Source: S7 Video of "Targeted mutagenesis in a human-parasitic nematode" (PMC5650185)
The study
The authors inject CRISPR-Cas9 components against the twitchin gene unc-22, which encodes a large intracellular muscle protein, into the gonad of free-living adult females of the skin-penetrating nematode Strongyloides stercoralis. They then examine the offspring and later generations.

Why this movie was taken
It belongs to the host-passage part. F1 larvae from injected mothers were used to infect gerbils, and later progeny were reared from the feces. The movie shows one infective third-stage larva (iL3), labelled "unc F2 or F3 iL3"; the generation is uncertain because larvae from feces can become iL3s directly or after one free-living generation. It lies on an agar plate and has been in 1% nicotine, an acetylcholine receptor agonist, for 8 min. Single greyscale view; no fluorescent marker is mentioned. Scale bar 100 µm. The frame interval and total duration are not stated.

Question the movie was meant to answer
What is the posture and movement, if any, of a larva descended from unc-22-targeted worms after 8 min in nicotine?

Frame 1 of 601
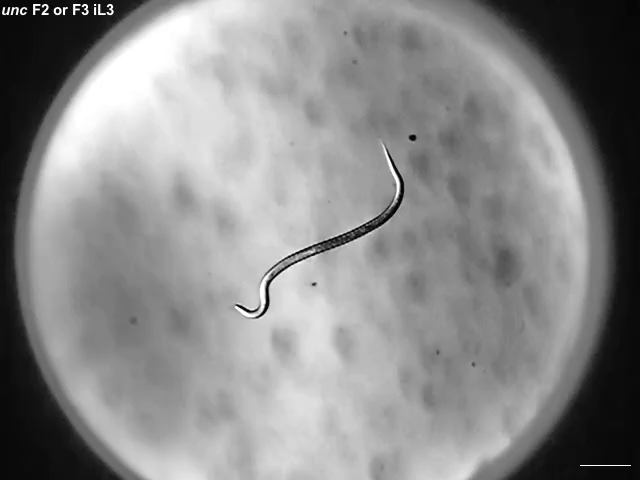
The body-wall muscle of this skin-penetrating larva is being tested under sustained excitation. In nematodes, muscle lies in longitudinal strips beneath the cuticle and pulls against internal fluid pressure. Motor neurons releasing acetylcholine contract one side while the other relaxes, so bends travel along the body. Nicotine disturbs this patterning by opening acetylcholine receptors on the muscle directly. Twitchin, a giant titin-like kinase of the sarcomere, helps regulate contraction; *C. elegans* without it twitches, and nicotine intensifies the twitching while stopping wild-type worms [PMC9935820]. The test here is whether a descendant of *unc-22*-targeted worms also escapes paralysis, which would suggest that the mutation passed through the gerbil host.

After 8 minutes in nicotine, the larva, about 0.56 mm long, holds an S-shaped posture. The blunt, hooked end is very probably the head: the paler stretch behind it fills about 45% of the body before the dark, granular gut begins, much like the long oesophagus of this stage (about 43% of body length [PMC11784425]). The tapering tail end bends more gently. The wild-type larva in the same paper's matching movie lies in a tight coil, so this larva is already more open, but one frame cannot separate active twitching from a frozen bend or ordinary undulation, and posture alone does not reveal the genotype.

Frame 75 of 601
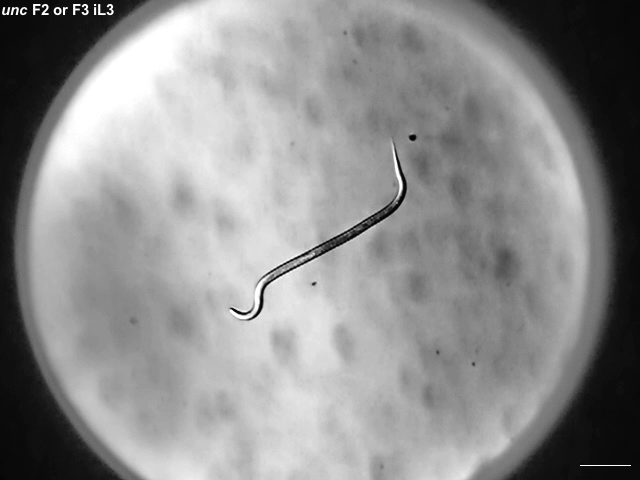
The larva is not locked in nicotine paralysis: its body-wall muscle is still shortening and relaxing, so the S-shape was not a frozen bend. The tail swings sideways by roughly 75 µm early on, stays mostly there apart from one brief inward flick, then returns most of the way. Meanwhile the front flexes and rebounds at least four times: the bend behind the head deepens and the head tip drops by about 30–50 µm as the hook opens, then the mid-body straightens and the hook tightens. Yet the bends stay near the same places, with no clear wave passing along the body, and the larva gains almost no ground.

Muscle on opposite sides is therefore changing its balance of tension locally and repeatedly, without producing effective crawling. That fits loss of twitchin, which would leave contraction poorly regulated while nicotine keeps the receptors stimulated. Weak, neuron-driven undulation that survives the drug could look similar, so the movement supports an *unc-22* phenotype but does not prove it.

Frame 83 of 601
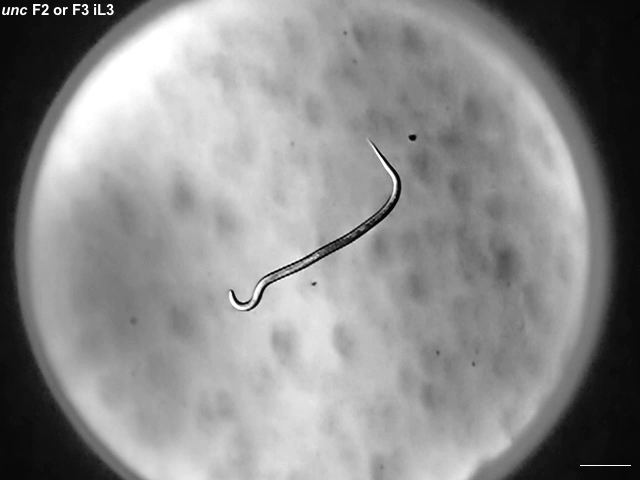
The larva's body-wall muscle flexes and then rebounds past its starting pose within a few frames. Between two consecutive frames, the mid-body goes from nearly straight to bowed, the bend behind the probable head broadens and the hook opens slightly, lowering the head tip by about 20 µm. The rebound follows in two steps: the mid-body straightens again, the hook closes into a deep U, the head tip rises by about 60 µm and the tail tip swings inward by about 70 µm from the bowed pose. Opposing muscle strips must therefore be both tightening and letting go, with relaxation still possible under nicotine.

Head, mid-body and tail change together, with the main bends staying near their old positions and the larva gaining almost no ground. Such rapid reversal without a travelling wave strengthens the case for twitching, probably from contraction poorly restrained without twitchin. Residual motor-neuron drive could still contribute. Each image in this file is repeated for about three frames, so the apparent holds between shape changes say nothing about sustained contraction.

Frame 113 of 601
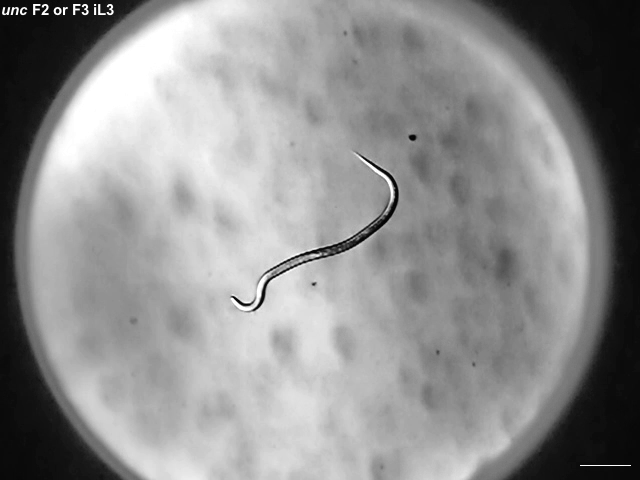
The larva's muscle now seems to work in two layers: a sustained contraction that keeps it S-shaped, and repeated brief shifts in tension on top. The hook loosens from its deep U but never straightens, and the tail bend persists. Around these, the body shuttles between two similar poses. In one, the mid-body is sinuous and the tail swings inward; in the other, the mid-body straightens, the bend behind the probable head deepens and the tail swings back. The larva leaves and re-enters the inward-tail pose, with some tail-tip swings of about 50 µm.

Head and tail shift together, yet the bends largely keep their places and the swings cancel, so the body gains no ground. Steady nicotine excitation probably supplies the held tone, with poorly restrained contraction producing the jerks, as expected without twitchin. The returning poses leave rhythmic motor-neuron drive more plausible than before, though passive elastic recoil of the cuticle could also restore them.

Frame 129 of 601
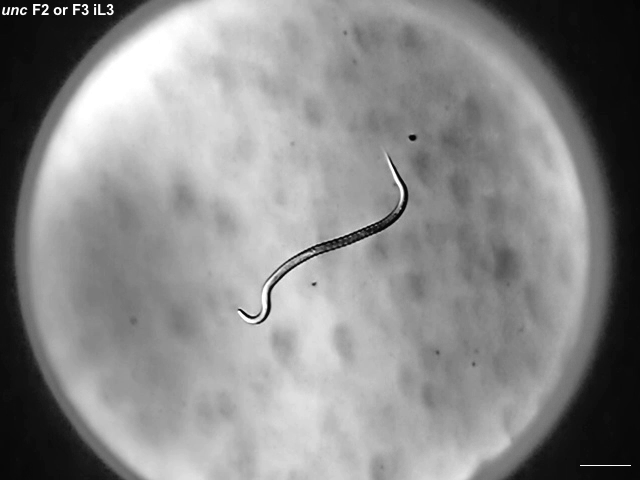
The larva's muscle contracts and releases again in brief bouts, with front and rear moving together. The region behind the probable head bows and broadens its bend while the tail tip eases outward; then the front springs back, the hook deepens and rises, and the tail is drawn further inward than at any earlier point. The front then bows again over two poses, lowering the head tip by roughly 40 µm from its highest point, as the tail opens by about 80 µm and its bend tightens slightly nearer the tip. Overall the head ends about 30 µm lower and the tail tip about 60 µm further out.

This fits the two poses described earlier: inward tail with a short front bend, outward tail with a bowed front. The pairing could come from shared motor-neuron drive, or simply from bending of the mid-body swinging both ends, so it does not by itself argue for or against regional twitching in muscle that is probably poorly restrained without twitchin. The slight tailward shift of the rear bend could be a fragment of a neuron-driven wave, but the hook persists and the body makes no clear progress, so any such wave is ineffective.

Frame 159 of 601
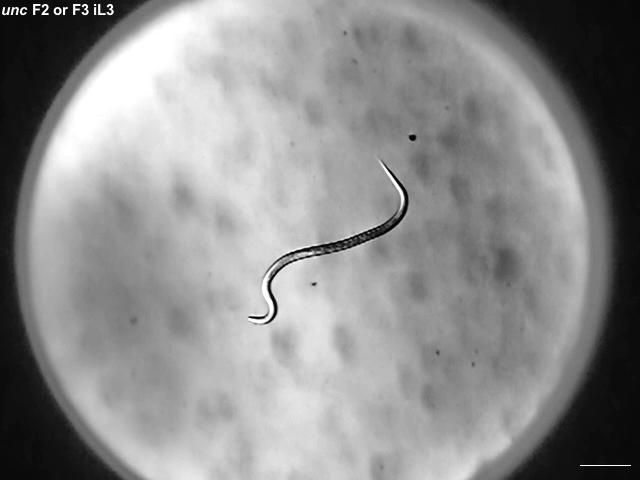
The larva's muscle keeps switching tension, with the tail now showing the clearest build-up and release. Its bend broadens toward the mid-body as the tip is drawn inward over several views, then is abruptly undone: the tip springs outward by about 80 µm and the bend tightens nearer the tail, before creeping inward again. Gradual recruitment of muscle on one side followed by rapid relaxation, opposing contraction or cuticle recoil could all produce this asymmetry.

The front pairs with the tail inconsistently. The tail is most inward when the bend behind the probable head is short and sharp, but it is also inward at the end, when that bend is broad and deep and the hook has partly opened. This supports regional twitching. However, the body nearly repeats an earlier pair of poses before diverging, and the tail bend's shift could be a fragment of a backward-running wave, so neuronal drive remains possible. The two ends finish about 20 µm closer because the body is more bent, with no clear crawling.

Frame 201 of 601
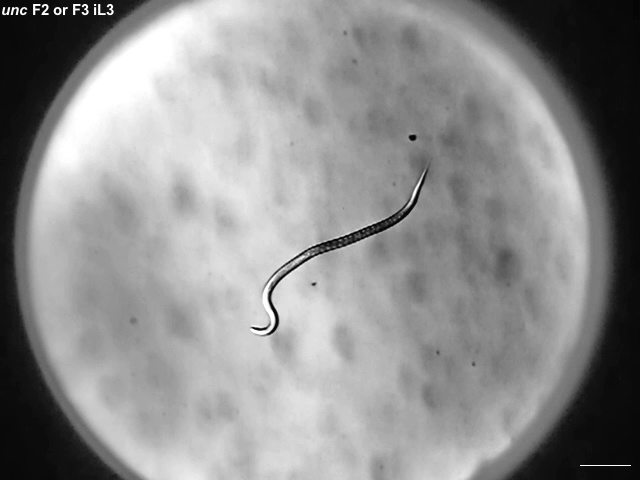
The tail muscle repeats its build-up and quick release, but this time the release goes further and largely undoes the tail bend. The tip is first drawn inward by about 60 µm, with a small rebound on the way, as the hook deepens into a U and the mid-body straightens. It then springs out by roughly 95 µm in a single step and drifts further out, leaving only a shallow bend closer to the tip. The tail curve is therefore not a fixed contracture, correcting my earlier idea of lasting tone there; only the head hook never straightens.

Meanwhile the front re-straightens behind the hook and bows again more than once, while the tail stays out. The same front pose thus occurs with the tail fully in and fully out, supporting regional twitching, probably from muscle poorly restrained without twitchin. However, the bend's flattening toward the tip also resembles a neuron-driven wave leaving the tail. The ends finish about 80 µm farther apart because the body is straighter, without clear crawling.

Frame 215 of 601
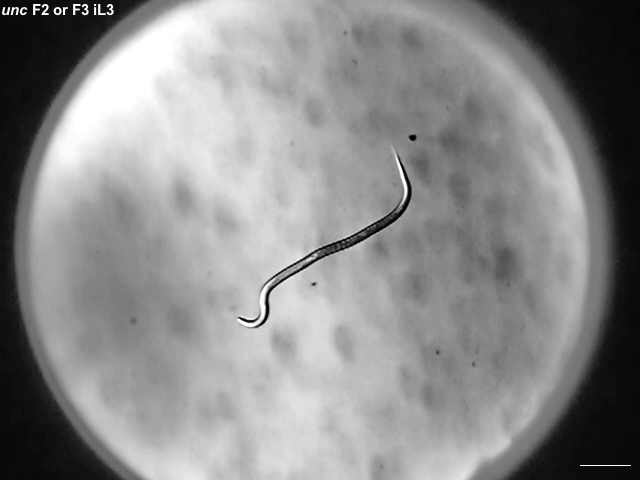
The larva's tail muscle tightens its bend again, while the front makes one clear adjustment and then only small ones. In the first step, the bend behind the probable head shortens and the head lifts, and the tail tip is drawn inward by about 55 µm. The mid-body then becomes almost straight, the head tip rises and falls again by 20–25 µm, and the tail partly opens, before its tip swings inward by about 70 µm in one step and its bend deepens. The front changes little during that last reversal.

The tail can therefore change its tension balance without a matching change near the head, again supporting regional twitching, probably from muscle poorly restrained without twitchin. The largest inward pull comes between two successive views, so slow build-up followed by quick release, as I described earlier, is not a fixed pattern. The tail bend deepens roughly in place and the larva makes no clear progress, which argues against effective propulsion but does not exclude local motor-neuron drive or recoil.

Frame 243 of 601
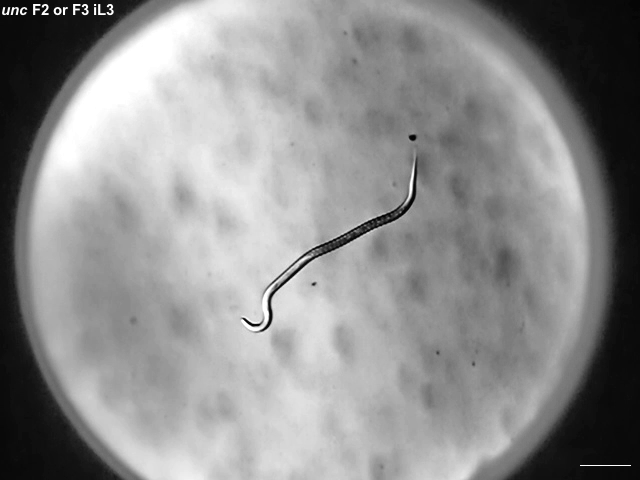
The larva's muscle continues its back-and-forth contraction, starting with a joint bow and then letting front and tail go separate ways. In the first step the front bows and the tail tip swings out by about 70 µm. The bow then collapses as the hook deepens and the head rises by about 30 µm, and the tail is drawn back over the next views to roughly its starting pose, before it swings out again and finishes about 45 µm outside where it began. When the tail is fully in, the bend behind the probable head is short and sharp; that bend then lengthens and bows, carrying the head tip about 45 µm while opening the hook, before partly reversing.

The last part of this second bowing occurs while the tail hardly moves, unlike the first. The same front movement can therefore come with or without a tail swing, which again favours regional twitching, probably from muscle poorly restrained without twitchin, though local motor-neuron drive could do the same. The tail bend becomes shallower without shifting clearly toward the tip, so this outward swing gives little support for a wave leaving the tail, and the larva still does not crawl.

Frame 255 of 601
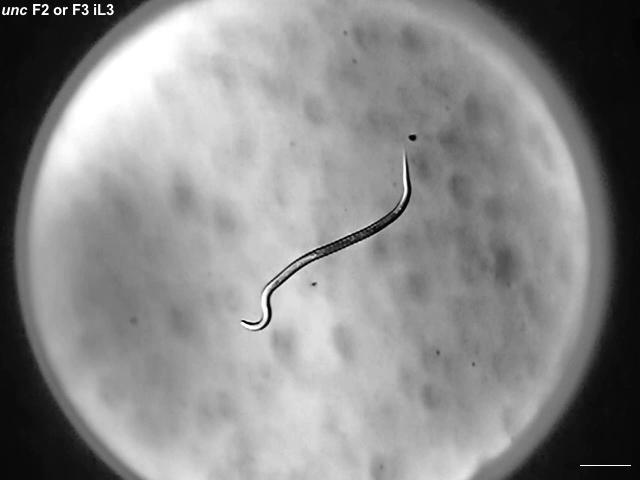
The larva's muscle makes one whole-body jerk, then front and rear recover differently. In the first step the tail tip is pulled inward by about 60 µm as the bend behind the probable head shortens and sharpens, the hook deepens into a U and rises by about 40 µm, and the mid-body straightens. The tail then springs back by roughly 40 µm, is drawn about 20 µm inward again and swings out once more. The front instead returns in one direction, its bend lengthening at each change while the hook opens into a shallow arc.

Near-simultaneous onset at both ends suggests a shared trigger, possibly motor-neuron drive, although a strong local contraction could also lever the stiff body. The later mismatch again favours regional twitching, probably from contraction poorly restrained without twitchin. The front's steady return could be muscle relaxation aided by cuticle recoil. Both ends finish within about 20 µm of where they began, so this activity is repeated contraction without crawling.

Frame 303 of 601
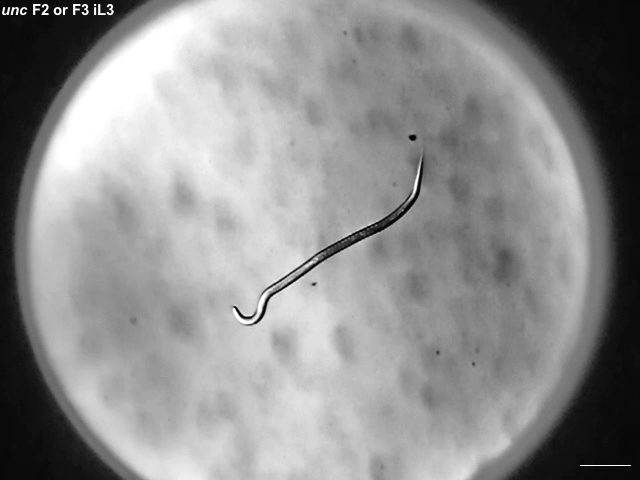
The larva's muscle repeats the whole-body jerk of the last interval, then its two ends drift out of step and the body ends with a joint straightening. First the head hook deepens into a U and rises by about 60 µm, the bend behind it shortens, and the tail tip is drawn inward by about 45 µm. The tail is pulled in by almost as much again while the front is already loosening. After the front tightens once more, both ends relax; the tail then curls back in with the front barely moving. In the last step the tail springs out by about 80 µm as the mid-body straightens.

The recurring paired onset makes a shared trigger, such as surviving motor-neuron drive, more plausible. Yet the short front bend accompanies a tail that is in early on and fully out at the end, which still favours regional twitching, probably from contraction poorly restrained without twitchin. The final straightening could be muscle relaxation with cuticle recoil, and it produces no clear crawling.

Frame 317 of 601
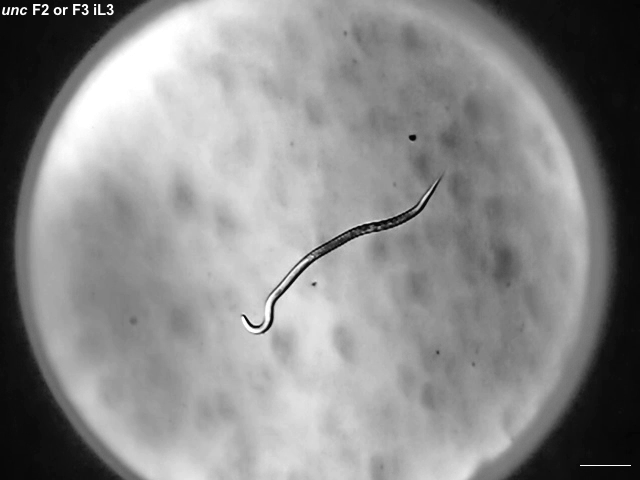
The larva's muscle runs twice through much the same bend and release, with front and rear better coupled than in recent intervals. The front acts first: the bend behind the head hook lengthens and the mid-body begins to bow while the tail stays still. The tail tip then swings out by about 50 µm as the bowing deepens and the hook flattens. Both ends then return almost to their starting pose, with the tail back in and the mid-body straight, before bowing and outward tail movement begin again.

The front-first order and the repetition make patterned motor-neuron drive more plausible, although recoil or leverage along the stiff body could also link the ends. The second round differs: the hook closes back into a U while the tail keeps opening, finishing about 65 µm from its starting position. Head muscle can therefore contract separately, which still fits regional twitching from muscle probably poorly restrained without twitchin. The swings again bring no clear crawling.

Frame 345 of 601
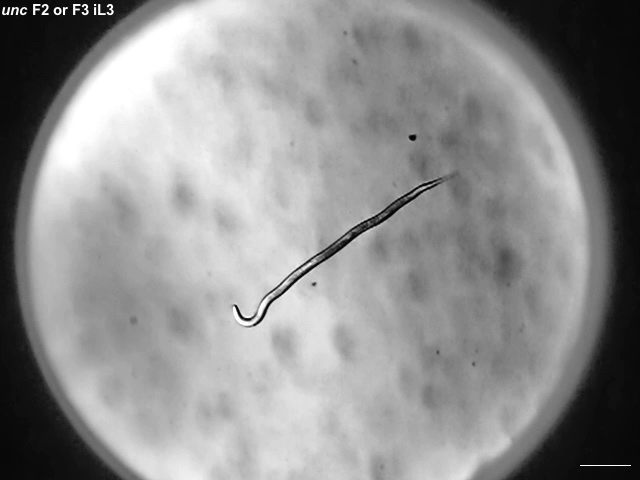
The larva's tail muscle lets go of its usual bend completely and then curves slightly the other way, so the strip on the opposite side can apparently take over under nicotine. At first both ends act together: the tail tip is pulled inward by about 45 µm as the bend behind the head hook shortens and the mid-body straightens. After a brief hold, the tail swings out by about 70 µm over two views, mostly in the first, while the front barely moves.

The front then bows and its hook flattens, but it closes back into a U with the tail staying nearly still. This independence again favours regional twitching, probably from muscle poorly restrained without twitchin. Cuticle recoil could straighten the tail but would not readily reverse its curve, so active contraction is more likely, although the faint tip may be partly out of focus. Alternating sides also suits motor-neuron drive. The ends finish about 35 µm farther apart through straightening, without clear crawling.

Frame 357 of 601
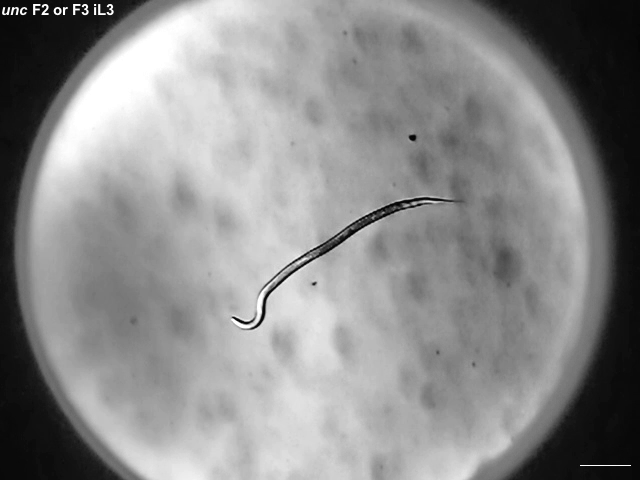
The larva's muscle throws almost the whole body into one arc, on the side opposite the usual tail bend, and then releases it from the front, in the most wave-like sequence so far. In the first step the nearly straight body bows from behind the head hook to the tail, in the same sense as the bend just behind the hook, and the tail tip swings about 80 µm further away from its usual inward side, so the slight reverse curve deepens rather than being undone. The mid-body then straightens, leaving this reverse bend confined to the rear while the tail barely moves. Finally, a new bow forms behind the hook as the mid-body curves faintly the other way, and the reverse bend sits nearer the tail.

A bend retreating tailward while another forms in front qualifies my earlier view that bends simply stay in place, and makes surviving motor-neuron patterning more plausible. The arc also shows that the strips opposite the usual tail bend can dominate along most of the body. Still, the arc appears everywhere between two views rather than travelling from the head, and the head tip finishes only about 30 µm from its start. Poorly restrained contraction without twitchin, followed by unequal regional relaxation, therefore also fits.

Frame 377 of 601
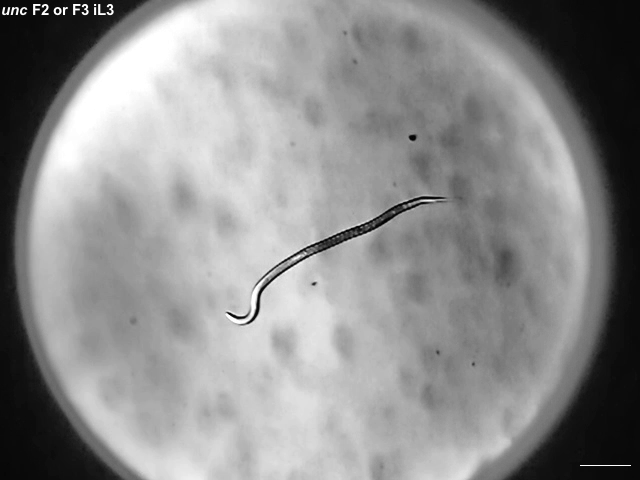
The larva's front muscle tightens and releases repeatedly while the reversed tail bend slowly withdraws toward the tip. The new bow behind the head hook is lost where it formed instead of travelling back: the hook closes into a deep U, the head tip rising by about 50 µm, and the mid-body straightens. Meanwhile the reverse bend in the rear shrinks and retreats toward the tail tip, letting the tip swing roughly 35 µm back toward its usual side.

The front then bows, partly straightens and bows again, with the hook opening each time and the tail moving little. The reverse bend's retreat could reflect surviving motor-neuron patterning, but the rebounding front favours regional twitching, probably from contraction poorly restrained without twitchin. The second bow ends with the rear mid-body starting to curve in the usual tail-bend direction while the tip still curves the other way, so opposite muscle strips probably dominate in neighbouring regions and the larva is more sinuous. Both ends shift only about 10–30 µm headward, too little to establish crawling.

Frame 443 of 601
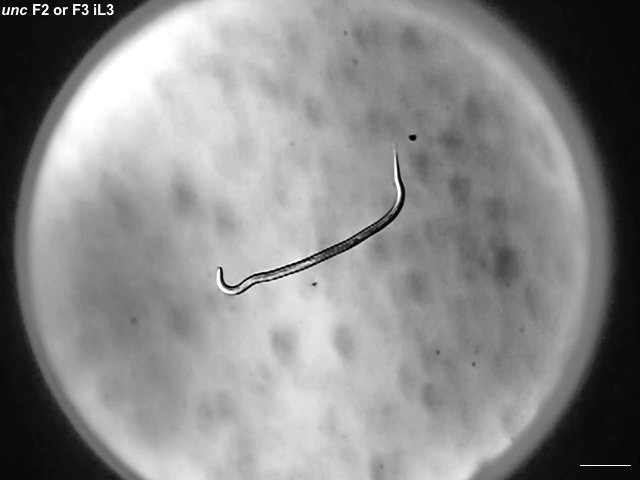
The larva's tail muscle rebuilds its usual bend, starting with an abrupt flip and continuing in uneven steps. Between two poses the remaining reverse curve near the tip gives way and the tip jumps about 75 µm inward, as the usual-direction curve in the rear mid-body deepens. That bend then shifts about a tenth of the body length toward the tail while the tip is drawn inward to about 180 µm from its start, with rebounds of 20–50 µm on the way. Later the bend broadens headward again, and the tip swings out by about 55 µm before partly returning.

The early tailward shift is the clearest yet for the usual tail bend, so patterned motor-neuron drive may survive nicotine; it also weakens my view that bends mostly keep their places. The front does not follow that progression. Its hook closes into a deep U as the mid-body straightens, raising the head tip by almost 90 µm, reopens at once as a bow forms behind it, and closes again at the end as the bow collapses. That rebound still fits regional twitching, probably from muscle poorly restrained without twitchin. The ends finish closer because the body is more bent, while the mid-body barely advances, so even this wave-like bend yields no clear crawling.

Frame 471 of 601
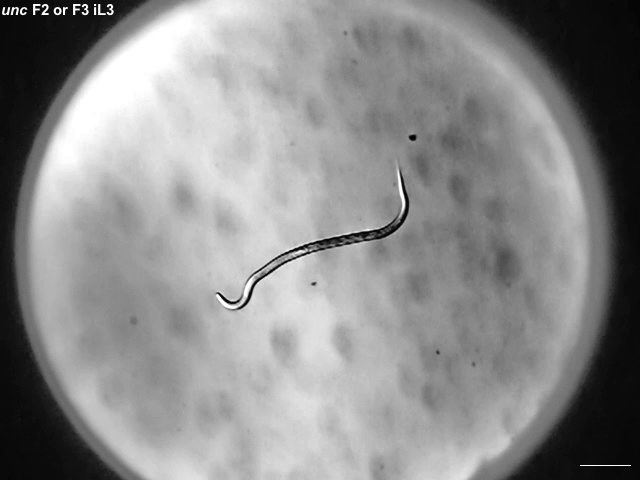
The larva's muscle builds tension at both ends together, then lets go abruptly. Before that, the front acts largely alone: the body bows behind the head and the hook opens, then the bow partly collapses while the tail hardly changes. Next, the hook closes into a U as the tail tip is drawn inward by about 80 µm over two views, and the tail bend broadens into the mid-body. In the last step this reverses: the tail springs out by about 80 µm, the head tip drops by roughly 75 µm and the front bows again.

The tailward progression of the last interval has therefore stalled, with the rear bend finishing near its starting place, which weakens the case for a sustained travelling wave. The shared build-up could still come from motor-neuron drive, while the early front-only flex fits regional twitching, probably without twitchin's restraint. Relaxation with cuticle recoil, or opposing contraction, could power the release. The larva makes no clear progress.

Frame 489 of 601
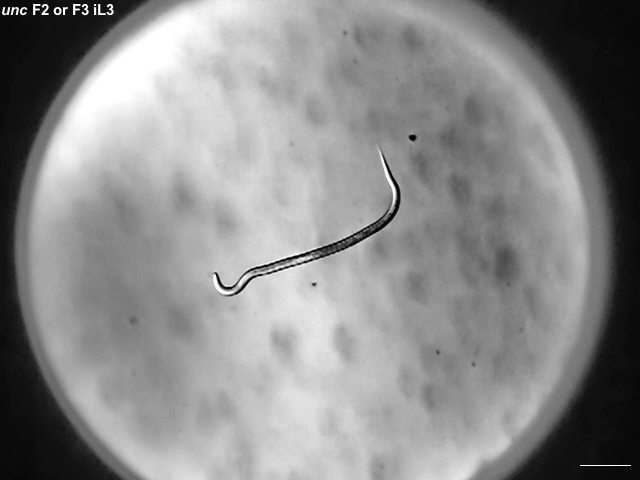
The larva's muscle runs almost twice through the same whole-body contraction, with both ends closely coupled. First the bow behind the head hook collapses as the mid-body straightens, raising the head tip by about 35 µm. The tail tip is drawn inward over three views, by roughly 50 µm in all, as its bend broadens, and the hook closes into a U last. The tail then starts to release; in the next view it springs further out while the front bows and the head drops. A single step then restores much of the tightened pose, pulling the tail in by about 50 µm.

This matched cycle makes a shared motor-neuron drive more plausible than recent front-only flexes did, although mid-body straightening could swing both ends by leverage. The unequal timing, one gradual tightening and one abrupt, still suits contraction poorly restrained, probably without twitchin. The bends reverse largely in place and the larva makes no clear progress.

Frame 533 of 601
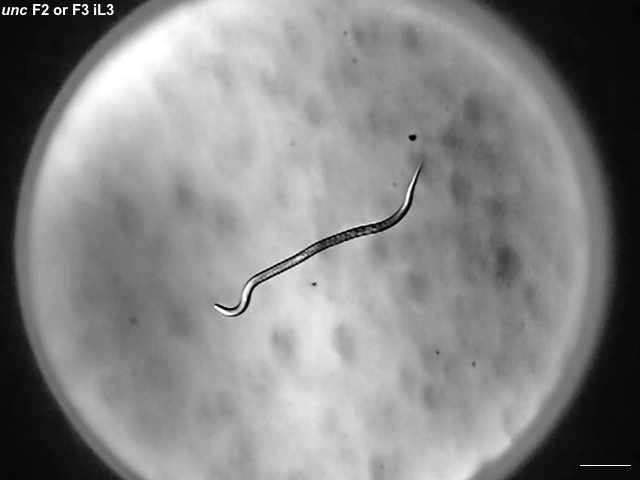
The larva's muscle bends and releases twice, first abruptly and then gradually, with tail and front only partly linked. The tail lets go first, its tip springing out by about 105 µm over two poses and rebounding by some 40 µm, while the front flexes by only about 15 µm and the head stays hooked. The front then bows: the hook opens, the head tip drops by about 65 µm, and the tail swings out again. In the next views the hook recloses and the tail is drawn partly back in. The front later rebuilds its bow over several views, while the tail drifts out slightly and back.

During this slower round, the mid-body straightens and then curves the opposite way in its rear half, confining the sharpened tail bend closer to the tip. That resembles the earlier tailward progression, so patterned motor-neuron drive may recur intermittently under nicotine. The tail's largely independent first release and the abrupt front rebound still favour regional twitching, probably from muscle poorly restrained without twitchin. The larva makes no clear progress.

